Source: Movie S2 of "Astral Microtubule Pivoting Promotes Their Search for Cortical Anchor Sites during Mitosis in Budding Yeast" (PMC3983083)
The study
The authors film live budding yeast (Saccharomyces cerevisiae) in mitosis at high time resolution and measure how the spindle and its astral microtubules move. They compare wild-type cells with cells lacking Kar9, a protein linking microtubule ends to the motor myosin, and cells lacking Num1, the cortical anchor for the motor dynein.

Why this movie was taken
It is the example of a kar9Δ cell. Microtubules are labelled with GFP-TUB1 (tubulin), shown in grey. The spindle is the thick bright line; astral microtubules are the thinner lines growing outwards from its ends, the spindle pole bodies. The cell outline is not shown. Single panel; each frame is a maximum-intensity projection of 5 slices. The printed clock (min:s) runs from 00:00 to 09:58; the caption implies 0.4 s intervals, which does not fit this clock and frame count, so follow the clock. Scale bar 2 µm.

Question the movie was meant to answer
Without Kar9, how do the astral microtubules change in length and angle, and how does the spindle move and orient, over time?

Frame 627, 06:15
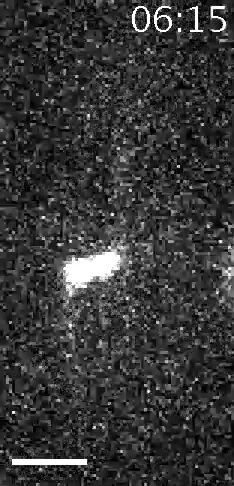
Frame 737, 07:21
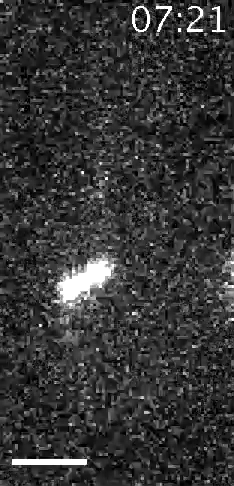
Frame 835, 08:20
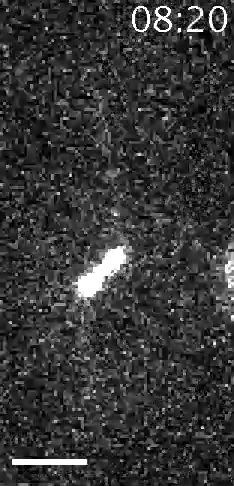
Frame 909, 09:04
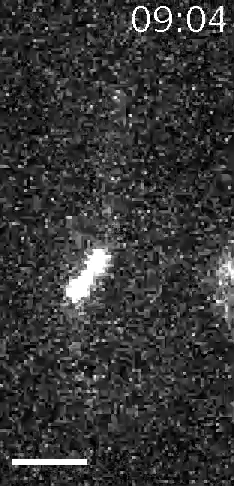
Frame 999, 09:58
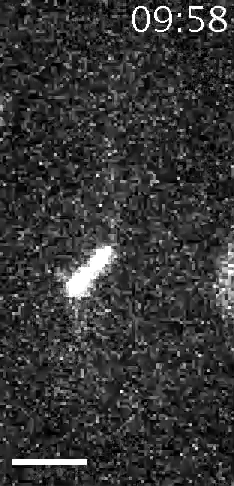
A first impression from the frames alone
Alignment improves while position does not: the spindle turns toward the line of its asters but stays far from the neck. Frames: from about 06:33 the bud-directed microtubule reaches deep into the bud. Tilt climbs in steps from about 21-24° to above 50° by 09:04, against about 10° at the start, while the nearer pole stays about 2 µm or more from the neck. A 0.4 µm advance at 08:00-08:20 is undone by 08:36. Knowledge: Kar9-dependent movement normally couples orientation to neck approach. Inference: two oppositely directed asters may provide an aligning torque while their axial forces cancel, so orientation and positioning would need different machinery. Part of the angle change could be tipping in depth.

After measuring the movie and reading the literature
Yeast spindle turns without approaching the bud
In one yeast cell lacking Kar9 the dividing spindle turned toward the mother-bud axis over three minutes while its centre stayed about 3 µm from the bud neck, but other turns in the same cell did move it, and opposed pulling by its two asters is not shown.

The tests that would show opposed asters turning this spindle either failed or cannot be run. Relaxation toward the microtubule direction was tested: raw data looked positive, but detrending over 120 s removed significance, the lower microtubule did not predict turning, and in the late window the upper one had the opposite sign. The microtubules are dim, so the test is weak. Cutting an aster, removing dynein and measuring depth cannot be done from this movie.

What is seen is simpler. A budding yeast spindle must point at the bud and also move to the neck. From 6:33 to 9:24 this kar9Δ spindle turned from 21 to 57 degrees, where about 90 is the mother-bud axis. Its bud-side pole stayed 2.5-3.0 µm from the neck, gaining less than 0.3 µm, and its centre moved 0.13 µm away. Averaging frames revealed the cell outline and neck. Separation of the poles along the cell axis more than doubled, so rotation in depth is not the main cause, though it may contribute. About half, not all, of the 8:00-8:20 advance was lost, and the microtubule was clear deep in the bud only from about 8:00.

Counting every aligning swing of at least 15 degrees narrows the claim. In this movie the centre stayed within 0.3 µm in 2 of 4. In one of the others the bud pole advanced 1.0 µm in 17 seconds while the spindle aligned; in the last the whole spindle moved away. Turning and moving are sometimes linked and sometimes not.

Other movies do not make this a kar9Δ property. In S5, the only other kar9Δ cell, 2 of 3 swings kept the centre within the limit, one only just, but during its large turn the bud pole advanced 1.0 µm almost to the neck. A num1Δ cell turned 24 degrees with a still centre, and a wild-type spindle turned about 20 degrees while its centre moved back. The wild-type centre also advanced about 0.6 µm without turning, which shows that the tracker detects translation.

The best explanation, inferred, is irregular turning by intermittent cortical contacts. The source paper already says that movements may be rotation or translation, and that kar9Δ microtubules often stay in the bud without moving the spindle. All five figures and Table 1 were viewed; none plots spindle angle against position. The nearest other work relates angle and neck distance across cells or reports kar9Δ oscillation. What remains is one descriptive trace. Tracking in 3D in many kar9Δ and kar9Δ dyn1Δ cells would decide the cause.

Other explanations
1. Balanced torque from two opposed asters relaxing the spindle onto the aster line (first reader): about 0.1. The test needed, relaxation of spindle angle toward microtubule angle, was run and came out against it: early raw data and the whole raw trace were positive for the upper microtubule, but after 120 s detrending it was not significant (shift-null percentile 80-88; 93-97 with 60 s detrending), the lower microtubule did not predict, and in the late window the upper slope was negative, -0.56 to -0.63. Dim microtubules make the test weak. Laser cutting cannot be run here. For: the asters lie roughly along the mother-bud axis and the spindle ends nearer them.
2. Mother-side pull alone: about 0.12. Fits 6:33-7:33 (mother pole 0.60 µm back, bud pole 0.13 back) but not 7:40-8:20, when both moved toward the neck.
3. Rotation in depth as main cause: about 0.05; axial separation more than doubled. No z data exist in the movie.
4. Tracking, saturation or bleaching artefact: below 0.03 for angle; projected length is affected.

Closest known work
Nearest: PMC3983083 (source, opened): same movie, same stalled kar9Δ behaviour, rotation and translation named as separate; lacks angle against position within a cell. PMC7895971 (opened): across wild-type cells the old pole is nearer the neck as 3D alignment improves; a population relation in Kar9-positive cells. PMC5584168 (opened): says dynein makes kar9Δ preanaphase spindles oscillate across the neck, citing Yeh 2000 and Moore 2009 (neither opened); translation, not stationary turning. PMC6361202 (opened): measures spindle angle (43 against 25.7 deg) and pole-neck distance (1.63 against 0.71 µm) separately in a tubulin mutant; static, both defective together. Left as new: only the within-cell trace of angle against centre for this kar9Δ cell.

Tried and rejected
Automatic tracing of microtubule length and tip was too noisy. The aster-line test looked positive raw and failed later checks. S3 tracking after about 180 s and S4 after about 190-240 s was unreliable and left out of counts. My earlier statement that S3 showed no comparable turn was wrong: it turned 24 deg with a still centre. My earlier full repeat in S5 was too generous: its bud pole advanced 1.02 µm. In S5 bud-pole position follows angle (r = -0.86) and the centre does not (r = -0.10), partly geometry. Ten searches found no paper plotting angle against centre position within single kar9Δ cells; the search covers titles and abstracts of open papers only.

